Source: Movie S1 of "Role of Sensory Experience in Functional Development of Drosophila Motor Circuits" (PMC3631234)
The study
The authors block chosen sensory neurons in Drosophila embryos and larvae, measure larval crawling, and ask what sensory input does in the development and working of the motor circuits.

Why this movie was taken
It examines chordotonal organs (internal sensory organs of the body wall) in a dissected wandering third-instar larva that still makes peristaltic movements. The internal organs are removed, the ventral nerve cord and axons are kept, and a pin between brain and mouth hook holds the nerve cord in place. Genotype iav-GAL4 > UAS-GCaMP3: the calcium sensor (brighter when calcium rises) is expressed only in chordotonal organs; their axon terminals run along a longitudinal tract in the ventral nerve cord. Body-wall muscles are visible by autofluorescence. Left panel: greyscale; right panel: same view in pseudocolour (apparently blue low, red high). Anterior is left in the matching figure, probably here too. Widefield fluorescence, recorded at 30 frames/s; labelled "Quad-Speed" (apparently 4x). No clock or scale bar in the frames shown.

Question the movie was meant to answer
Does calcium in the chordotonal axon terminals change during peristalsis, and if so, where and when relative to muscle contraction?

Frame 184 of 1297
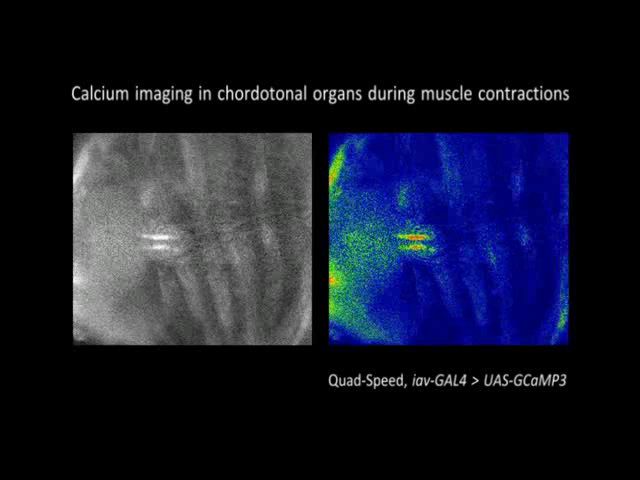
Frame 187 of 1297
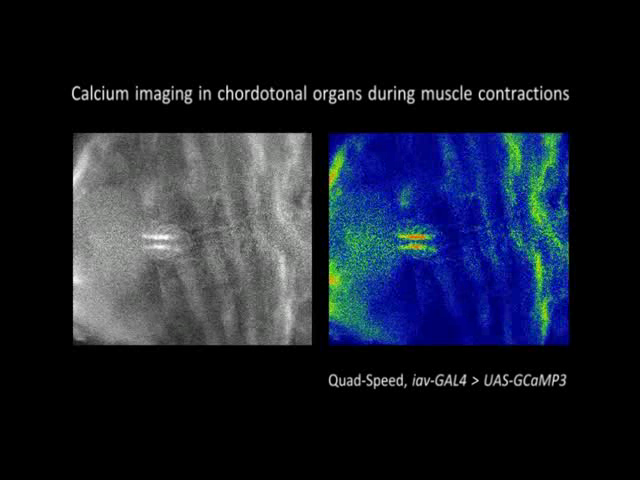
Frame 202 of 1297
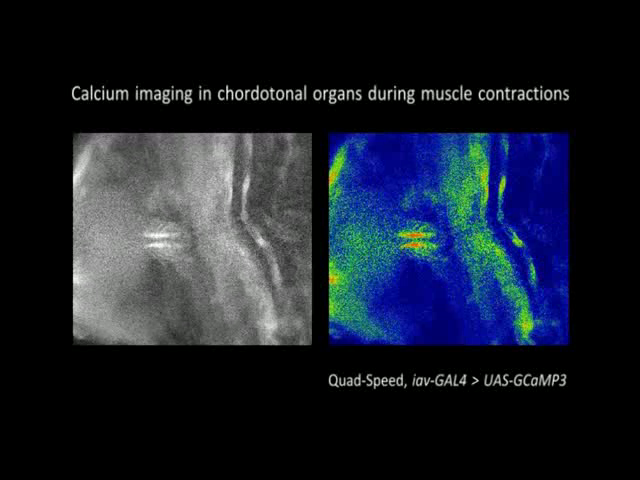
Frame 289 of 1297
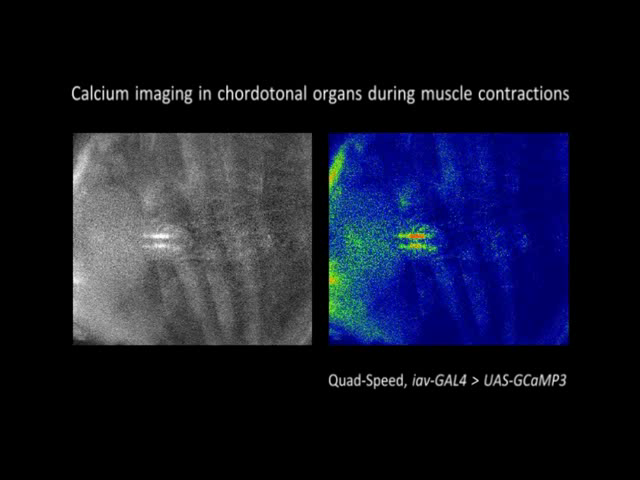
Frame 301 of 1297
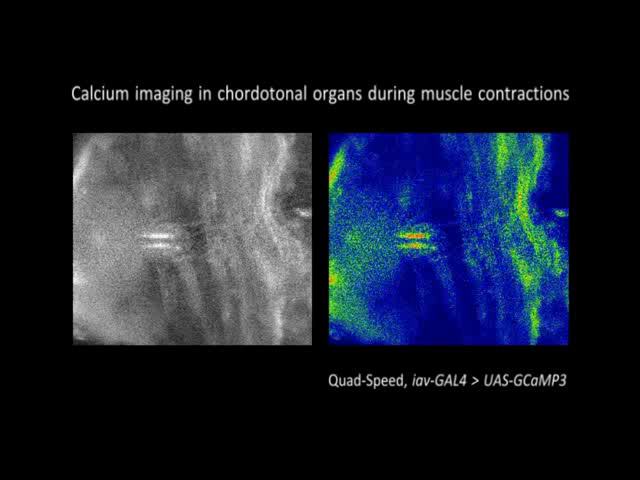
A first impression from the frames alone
One tract joins each wave about 5-6 s late, when the nearer segments are stretched. Seen: the stronger tract brightens at the first backward pull, whereas its partner stays weak (frames 519, 741, 963, 1037, 1074) and nearly matches it only around folding (202, 313, 697, 815, 1000). A fixed gain or focus difference would scale both time courses alike, so a repeated lag is more informative. Inference: posterior nerves on one side may be cut or stretched, so that the late tract reads mainly the visible segments. If so, its onset during backward spread, before folding, would be a cleaner hint of stretch sensitivity than the stronger tract can give. Cord roll and true left-right differences in wall movement remain possible. The late tract's posterior end also looks drooped, which suggests some tilt.

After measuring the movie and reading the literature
Two sides of nerve cord report stretch differently
In one dissected fly larva, stretch-sensor nerve endings on one side of the nerve cord were brighter than on the other during the pause before the main contraction in 7 of 7 crawling cycles, but the dimmer side usually gave a small signal at the start too, so it was weak early rather than late.

Chordotonal organs sense stretch and vibration in the larval body wall. Their central terminals form two parallel tracts. In each crawling cycle of this dissected larva the visible wall is pulled back, pauses, then moves again as the contraction enters and folds it forward.

What does not hold should come first. The lower tract does not simply join 5-6 s late. At the first pull both tracts begin within 0.4 s in five of five cycles tested, and the lower has a small first bump in six of seven; it is near absent in cycle 732 and missing in 1010. The overall lag is 0.8 s or less, where an added 5.2 s lag would have been seen. My own idea of two clean pulses is also weaker than it looked: the sag between them is not significant, and the second rise comes 0.4-0.8 s before visible wall motion in five of seven cycles, 2 s before in another, and out of order in the last, where the illumination steps.

What does hold is an unequal level during the pause. In posterior neuromeres the upper tract is above the lower in seven of seven cycles (+31.8 against +10.3 grey levels), in seven of seven with threshold-chosen times and in seven of seven on less saturated shoulders. The lower then rises further in six or seven of seven. Its contrast with the upper's flat second step is significant on the ridge but not on the shoulders (p=0.16), so clipping probably exaggerates that part. Clipping does not imitate the missing sag, and no window along the lower tract has the early plateau. Anterior halves rise alike.

The cause is untested. Unequal posterior input in a pinned preparation is likeliest to me, about even odds. Depth or tilt is next, since the posterior lower tract bends and there is no reference dye. The tail is out of view, so early unseen movement could explain the lead over wall motion.

Nearest known work, which I opened in part, shows larval lch5 neurons spiking transiently to stretch velocity and release. The source's Fig. 4 pools both sides, plots the early plateau and shows unequal tracts without comment. What is left is a side difference in one larva, probably from the preparation. A ratiometric recording with tail in view and nerve counts, in several larvae, would decide.

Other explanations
1) Tilt, roll or depth making posterior lower terminals poorly seen: about 23%. FOR: lower posterior end is bent, its x173-180 part visible but unresponsive. AGAINST: late response in the same pixels is nearly equal, tract separation steady, no lower window has the early plateau. Out-of-plane terminals are not excluded.
2) Clipping of the upper tract: probably exaggerates the second-step contrast (shoulder interaction p=0.16) but does not produce the unequal early level (7 of 7 on shoulders) or the missing sag. About 7% as sole cause.
3) Real left-right difference in wall movement: visible halves start together in 5 of 5 cycles tested, upper stronger; the tail is unseen. About 12%.
4) Central drive or presynaptic modulation of one side: would fit a rise that leads wall motion; no test possible. About 6%.
5) Crosstalk making the lower first bump: a separate ridge is seen in the difference map; about 2%.
The first reader's late-joining tract is not a rival to the cause; it is rejected as a description by common onset in 5 of 5 cycles tested, less firmly in 732.

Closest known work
PMC11418168 (opened, passages), nearest: larval lch5 spikes transiently to stretch velocity and release, with no tonic spiking in its tests, and at start, middle and end of a simulated contraction. Same: movement-related pulses. Differs: nerve recording with a probe, no terminals, no sides compared. Left as new: only the side difference in posterior terminals during the pause, in one larva.
PMC6624193 (opened, passages): multidendritic proprioceptors, left-right calcium difference tracks turning; other cells, intact larva.
PMC3631234 (source, opened): same recording, sides pooled.
PMC4637366 (not opened; search result only): fictive central waves.

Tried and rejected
Rejected: late onset of the lower tract (5 of 5 common onsets); constant 5-6 s lag; uniform gain difference; simple along-axis misalignment; clipping as sole cause; sideways cord shift (no shift in three cycles); lamp drop near frame 1045 (background-normalised). Came out against my own first version: significant sag (not found), exact locking of the second rise to wall motion (leads it; 5 of 7 close, one 15 frames early, one 27 late), and the second-step interaction off the clipped ridge (p=0.16). A check script failed, redone in a check. p values treat cycles of one larva as replicates, and most windows were chosen after looking.

